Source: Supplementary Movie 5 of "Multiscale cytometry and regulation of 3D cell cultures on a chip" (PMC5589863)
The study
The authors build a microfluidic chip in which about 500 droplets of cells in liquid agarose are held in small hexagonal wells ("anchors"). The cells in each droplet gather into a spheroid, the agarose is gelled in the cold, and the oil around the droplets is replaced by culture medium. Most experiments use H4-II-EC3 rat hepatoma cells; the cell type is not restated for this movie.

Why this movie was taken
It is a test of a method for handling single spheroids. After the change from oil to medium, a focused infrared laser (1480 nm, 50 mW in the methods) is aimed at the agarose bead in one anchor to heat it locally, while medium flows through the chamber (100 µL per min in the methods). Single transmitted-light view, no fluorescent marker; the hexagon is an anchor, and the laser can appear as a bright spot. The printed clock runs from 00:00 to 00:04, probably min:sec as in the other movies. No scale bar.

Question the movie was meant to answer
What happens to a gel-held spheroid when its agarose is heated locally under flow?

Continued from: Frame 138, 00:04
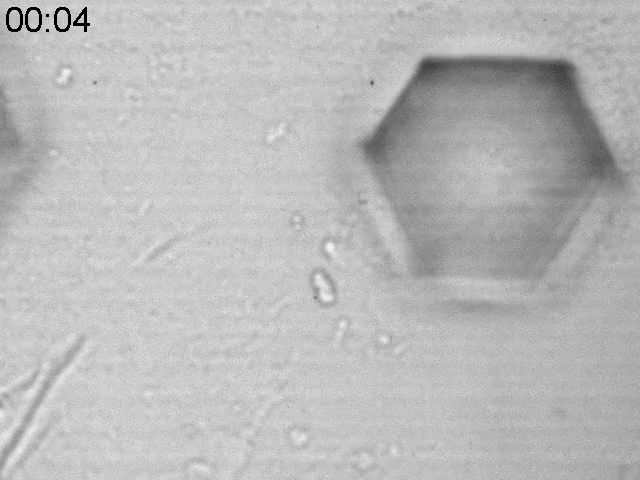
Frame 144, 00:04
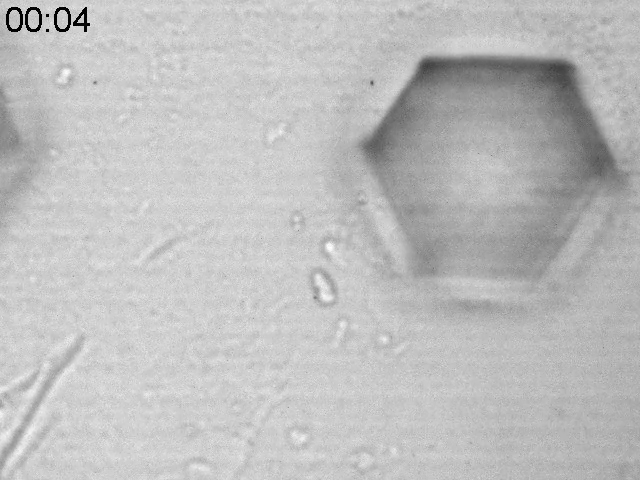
The anchor stays empty and no cells return or drift past, so the spheroid's departure looks lasting over this short interval, still within 00:04. The anchor walls show only a slight flicker, too small to show gel melting or moving, and no bright patch is present.

No cells or fragments are left in the anchor, so the spheroid apparently left no visible part of itself behind there, although clear agarose could remain unseen. Outside it, the fragment shed earlier no longer moves, and the small body beside the anchor wall creeps by only a few percent of a spheroid diameter. Both are probably stuck to, or held close to, a chamber surface. With nothing drifting freely, the frames no longer show how fast the medium is flowing.

Taken together, the movie supports local heating under flow as a way to release one chosen spheroid largely whole, with only a few loosely attached cells or blebs shed. It does not show the gel melting directly, nor whether the cells survived.

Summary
Cells bound to one another form a compact spheroid, held in its anchor by agarose, which gives them no adhesion sites. Heating should melt this physical gel, leaving cell–cell contacts to keep the cluster whole as flow drags it.

The spheroid is still at first, while a bright spot, probably the steered laser, stays off it. Late in 00:00 the spot reaches its flank, and the spheroid drifts and tumbles at once, far too fast for cell crawling. The spot then leaves the anchor. At 00:01 and early 00:02 the spheroid creeps and nearly stops, probably braced by remaining gel, while the spot stays outside or on the far wall. Later in 00:02 the spot sweeps back and forth toward the cells. The spheroid rolls into the nearest corner and emerges whole into the chamber, where a small body, probably a shed cell, shoots past. Through 00:03 it rolls away unevenly, even while the spot is out, so chamber flow probably drives it, and a small fragment is left behind. At 00:04 one loosely attached cell or small clump separates. The spheroid is then swept out of view and its anchor is empty.

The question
The movie answers this partly. Under local heating and flow, the spheroid loosens, leaves its anchor and is carried away largely whole, shedding only a few peripheral cells or fragments. The held position at the start of 00:00, the 00:02 exit, the 00:03 travel and the empty anchor at 00:04 show this clearly.

The mechanism is inferred. Clear agarose, temperature and flow are not visible, and no second, unheated spheroid is seen under the same flow. The spheroid does serve as its own comparison: it stays put before the spot first arrives, moves when the spot comes near in 00:00 and again in 00:02, and almost stops while the spot is away. This supports local melting, but a sliding bead is not fully excluded early on. Viability is untested. The spheroid is followed almost to the edge of view, but its last step is too long to be seen.

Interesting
1. Peripheral cells detach while the main body holds, so adhesion may be weaker at the rim. Some of these bodies could be dying cells or blebs. I am fairly sure that a fragment is left behind at 00:03 and that a cell or clump separates at 00:04, but unsure why. Cadherin imaging with live/dead dyes under graded shear would test this.

2. The spheroid shows no obvious swelling, general blebbing or break-up during its release, although the spot first comes right up to its flank. Its cells may have been heated little or only briefly, but damage could appear later. Confidence in health is low. A temperature-sensitive dye, then membrane-integrity and heat-shock protein (HSP70) assays over 24 hours, would tell.

3. The spheroid travels slowly and unevenly, nearly stalling twice in 00:03, and leaves small bodies behind. The fragment left at 00:03 has drifted on by 00:04, and another body becomes clear beside the anchor wall at 00:04, where only a wavy strand was seen before. Residual gel, floor contact or sticky cell debris could explain this. Confidence is low to moderate. Fluorescent agarose, DNA and membrane dyes, and side-view imaging would separate them.

